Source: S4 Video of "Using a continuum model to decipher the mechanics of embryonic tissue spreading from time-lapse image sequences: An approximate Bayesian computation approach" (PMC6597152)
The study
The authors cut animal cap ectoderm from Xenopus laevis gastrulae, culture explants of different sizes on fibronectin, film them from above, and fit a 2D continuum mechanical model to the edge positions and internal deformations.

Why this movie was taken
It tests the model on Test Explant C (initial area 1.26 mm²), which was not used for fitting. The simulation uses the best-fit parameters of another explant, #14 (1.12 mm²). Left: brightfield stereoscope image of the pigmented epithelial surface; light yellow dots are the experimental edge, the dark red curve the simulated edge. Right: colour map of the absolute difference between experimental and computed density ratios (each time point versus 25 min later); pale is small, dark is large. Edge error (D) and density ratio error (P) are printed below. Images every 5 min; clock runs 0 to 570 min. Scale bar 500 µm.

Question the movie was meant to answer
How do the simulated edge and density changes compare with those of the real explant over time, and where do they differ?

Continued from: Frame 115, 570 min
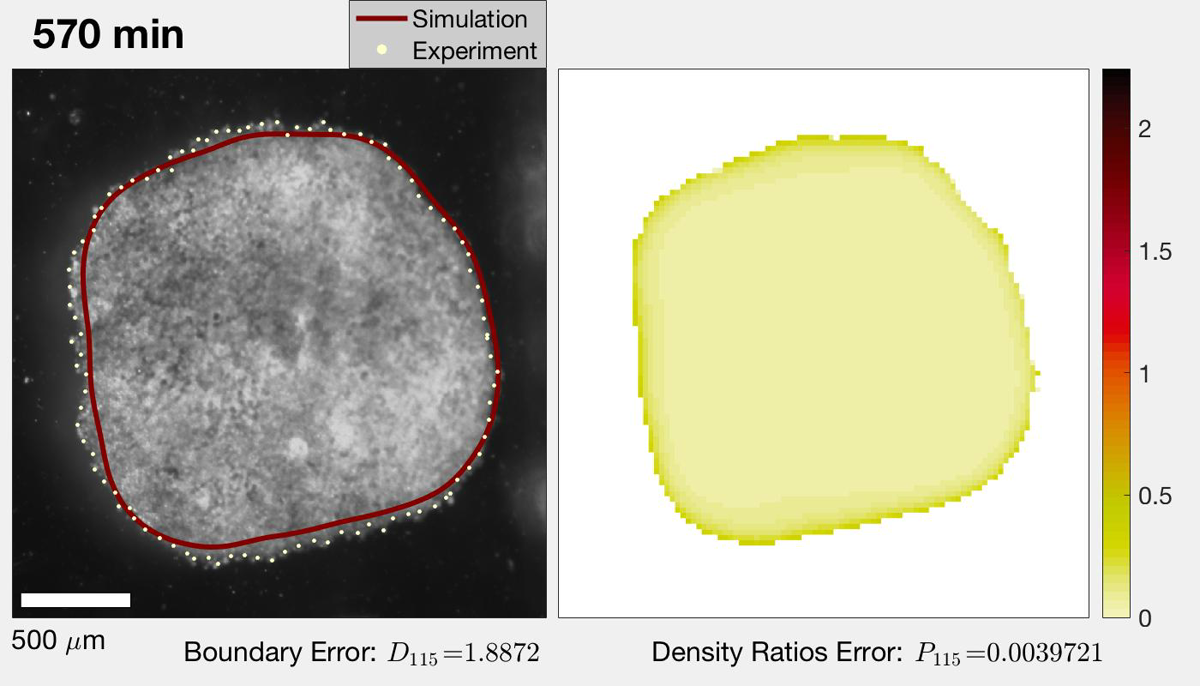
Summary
Animal cap ectoderm is a cohesive sheet with a pigmented superficial epithelium above deep cells that can bind fibronectin. In such explants, margin cells pull outward, junctions transmit tension inward, and adhesion resists sliding. This explant's margin barely moved until about 110 min, yet its surface was already stretching: central pigment spread by about 13% in area in the first 75 min while the outline gained about 3%. The upper side then bowed outward, and by 225 min most sides were advancing, with stretch concentrated near the rim and the centre almost still until about 325 min. Spreading was uneven: the right margin slowed around 300 min, the upper right flank lagged, and the notched lower side straightened by 375 min. From about 350 min the centre stretched strongly again, faster than the outline until about 500 min. All sides advanced by 450 min, and the edge moved fastest late in the movie. The sheet widened from about 1.4 to 2 mm, roughly doubling its projected area, and its corners rounded while the outline kept its general shape. Pigment patches kept their arrangement but lost contrast, consistent with stretching of a coherent sheet without extensive cell mixing. The edge's delay and later speed probably reflect adhesion maturing, traction rising or tissue softening; protrusions, deep cells and forces are not visible.

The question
The movie answers this clearly for the edge and partly for density. The borrowed parameters predict the overall form and size but not the timing. The simulation spreads immediately and leads all around at 150 min (edge error 3.95, just after its peak of 4.00 at 135 min), leads most on the right at 300 min (3.17), and is closer at 450 min (2.14). Enclosed areas match near 525 min. Error reaches a late low of 1.61 at 530 min, then rises to 1.89 at 570 min as the tissue overshoots at left, bottom and top. Overall density error largely follows the edge gap: it rises from 0.0036 at 5 min to 0.0066 at 125, falls to 0.0035 at 485 and ends at 0.0040. The map shows something else: mismatch grows at the rim from about 150 min and faintly through the interior from about 300 min, even while the overall number falls. The map is unsigned, but the pigment pattern suggests that the later interior mismatch is real tissue stretching more than predicted.

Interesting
1. The margin waits nearly two hours while the surface inside it stretches. Flattening of a domed explant, a contracting or rolled rim, or slow adhesion assembly could explain this. I am confident of the delay and the inner stretching, not the cause. In two other explants from the same study the edge advances from the start but also ends beyond its simulation, so the delay is not shared by all, while late overshoot recurs. Side-view imaging of actin, myosin and integrin, with myosin inhibition or different fibronectin densities, could separate the causes.

2. The upper right flank and right margin trail for hours, then largely catch up. Margin cells there may have fewer deep-cell contacts or a different cut, thickness or embryonic origin. The lag is clear; its cause is a guess. Traction force microscopy on explants of marked orientation, with controlled cuts, would test whether the lag follows origin or cutting.

3. Pale spots appear inside the sheet: two in the lower half, visible by about 375-410 min and persisting to 570 min, and a faint streak in the central dark patch that brightens after about 515 min. They could be parted pigmented cells, exposed deep cells, extruded cells or adherent debris. My confidence that they belong to the tissue is low. Confocal imaging with membrane labels and separately marked deep and superficial layers would decide.

